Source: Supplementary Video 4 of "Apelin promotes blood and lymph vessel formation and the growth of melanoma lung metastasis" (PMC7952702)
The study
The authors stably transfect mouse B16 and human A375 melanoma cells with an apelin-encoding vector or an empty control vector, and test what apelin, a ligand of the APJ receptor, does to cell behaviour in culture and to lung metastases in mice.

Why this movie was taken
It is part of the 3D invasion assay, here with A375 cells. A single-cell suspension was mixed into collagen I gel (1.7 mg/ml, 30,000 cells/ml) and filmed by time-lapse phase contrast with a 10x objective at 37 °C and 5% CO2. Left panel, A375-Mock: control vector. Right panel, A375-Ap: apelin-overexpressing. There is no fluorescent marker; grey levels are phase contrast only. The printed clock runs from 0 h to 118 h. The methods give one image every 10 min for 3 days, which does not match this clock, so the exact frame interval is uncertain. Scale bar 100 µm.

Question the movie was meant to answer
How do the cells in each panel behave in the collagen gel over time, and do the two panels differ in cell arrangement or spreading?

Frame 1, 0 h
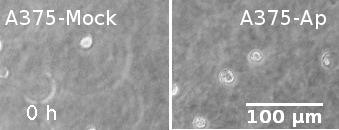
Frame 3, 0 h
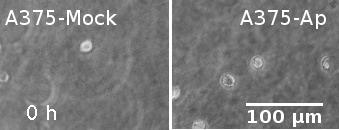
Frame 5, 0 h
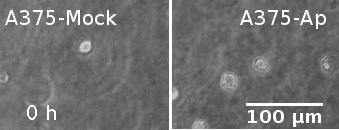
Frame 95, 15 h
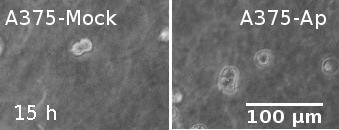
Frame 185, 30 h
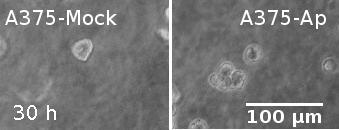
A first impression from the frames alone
The apelin daughter pair may rotate as a unit instead of reshaping at random. Seen: the pair's long axis is near horizontal at 3 h, tilted at 6 h, steep at 9 h, near horizontal again at 13 h, near vertical at 15 h and on the opposite diagonal at 16 h. The 3-6-9 h and 15-16 h changes turn the same way. The control pair also changes axis (13-16 h). Earlier notes read this as daughters merging and re-separating. A rotating doublet would alternately hide and reveal its cleft, which could explain both the single-outline and two-lobed stages. Known: persistent doublet rotation is described for epithelial cells in matrix. Inference: these weakly polarised melanoma cells may do something similar. The sampled frames cannot exclude back-and-forth turning between them.

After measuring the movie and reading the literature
Melanoma cell pair reorients irregularly, not spinning steadily
In the one apelin-melanoma cell pair filmed, the two cells keep changing the direction in which they lie and repeatedly round up together, but tracking every 20 minutes does not show a steady spin as one unit.

What is missing comes first. There is one apelin A375 pair and one control pair, no nuclear label, and one decoded frame per 20 min. Following each daughter, seeing turns out of the image plane, and testing myosin or cadherin were impossible. Nothing below concerns apelin's effect or mechanism.

Sister cells that stay attached can spin about each other, alternately hiding and showing the cleft, or press into one rounded body and part again. The first reader suggested spinning.

The pair is first visible at frame 15 and gains a third cell at about 107. Its axis certainly changes. But the impression of steady turning from 3 to 9 h fails: in frames 19-45 the nearly round pair wavers about horizontal (frames 15-45: net -18 deg, p=0.79), then jumps to a new diagonal between two frames.

Over the pair's life 17 of 24 steps are clockwise (net -378 deg, p=0.017). This is fragile: without three steps of 60 deg or more it is 14 of 21, p=0.15. Six outlines all lean clockwise, with p from 0.015 to 0.12. The same pipeline detected 7 of 8 imposed steady turns and none of 4 without rotation. The control pair leans the same way, not significantly (p=0.16). In the other 3D movie 0 of 2 B16 pairs turn persistently.

Why does the cleft vanish? From the lobes themselves, an end-on pair should cover 0.50-0.63 of its two-lobed area. 0 of 15 reliable rounded frames do; the median is 0.78, near the 0.79 of two spheres merging at equal volume (inference). In B16-apelin the cleft goes and returns on one axis.

Several measurements cut the other way. Width changes less with elongation than merging predicts (-0.10 against -0.33; early frames +0.08). Rounding shrinks this pair more than two others (0.78 against 0.93). The early size reference is only two frames; against the later size the early ratio is 0.65, near end-on. So tilting is quite possible.

A short bout late on (frames 93-121, 11 of 12 retained steps clockwise) is not excluded, but it was chosen after the fact, contains near-ambiguous steps and overlaps a division.

The paper's text, Figure 1 and all supplements say nothing of pair orientation. The nearest known result is MDA-MB-231 doublet rotation in 2D, 57 pairs, with reversals (PMC8491951). What remains is ordinary: one melanoma pair in collagen reorients irregularly and rounds up. Persistent unit rotation is not supported; the novelty label covers only that remainder.

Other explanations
1. Sustained rotation as a unit: about 8%. For: net -378 deg, p=0.017; flat width slope; stronger shrinkage on rounding than in 2 other pairs. Against: no net turn over frames 15-45; bias lost without 3 steps; the pipeline found 7 of 8 imposed steady turns; 0 of 15 rounded frames at the end-on size.

2. A short bout of rotation or position swapping, with tilting and reversals (frames 93-121): about 17%. For: 11 of 12 retained steps are clockwise, into the three-cell stage. Against: window chosen after seeing the data; frames 97 and 107 left out; two steps near 90 deg; one daughter divides at about 107; from 119 the outline takes in the neighbour; one pair. Afterwards (159-177, neighbour mostly excluded) the axis stays at 30-53 deg.

3. Focus or segmentation artefact as the whole explanation: about 3%. For: frames 27, 91 and 97 are unreliable; round shapes have poor axes; the neighbour enters later outlines. Against: two-lobed frames 47-63 and 93-105 are plain by eye; 43 of 46 frames agree across settings (R at least 0.8).

4. Not one pair throughout (division at 47, not 15): about 2% as the main account, not excluded. For: the object is round and small at 19-45, then suddenly two-lobed and larger. Against: two clear lobes at 15-17; 15 to 107 is about 15 h, like Mock's 53 to 141 (14.7 h; inference). If true, the rounded-area argument covers only the later frames (6 reliable ones, 0.78-0.92).

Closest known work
Nearest: PMC8491951 (opened). 57 MDA-MB-231 doublets in 2D rotate robustly, mean period 305 +/- 371 min, with abrupt reversals, as non-rigid position swapping. Same: adhering cancer cell pairs, often sisters, turning while their separation changes. Different: breast cells in 2D, replicated, tracked cell by cell. Left as new: only that 1 melanoma pair in collagen reorients irregularly with rounding; rotation itself is not shown here.

PMC5338862 (opened): melanoma cells coalesce in 3D Matrigel, A375M more slowly; no pair axis or doublet rotation in the passages returned.

PMC12714399 (opened): MDCK cysts in collagen I switch between rotational and invasive migration; cites breast cancer clusters that rotate in 3D. Epithelial and multicellular.

PMC4686989 and PMC9943890 (abstract openings only): rotation in epithelial sheets and colonies.

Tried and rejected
First positive control: fixed threshold gave wrong outlines (34 deg median disagreement) and detected nothing; replaced in a check. First Mock segmentations took in background or lost a lobe; replaced in a check. Even frames were not available. One script returned nothing and was rerun in parts. |Angle step| vs AR correlates weakly in Ap (rho -0.30, p=0.045), as in rotating doublets, but angle error at low AR predicts the same, so it decides nothing. B16-Ap outlines fail or are missing in several frames (95, 129-137, 167, 199), so its numbers are approximate. My first end-on prediction (0.5, pure geometry) was replaced by one measured from the lobes (0.50-0.63), which narrows the gap.

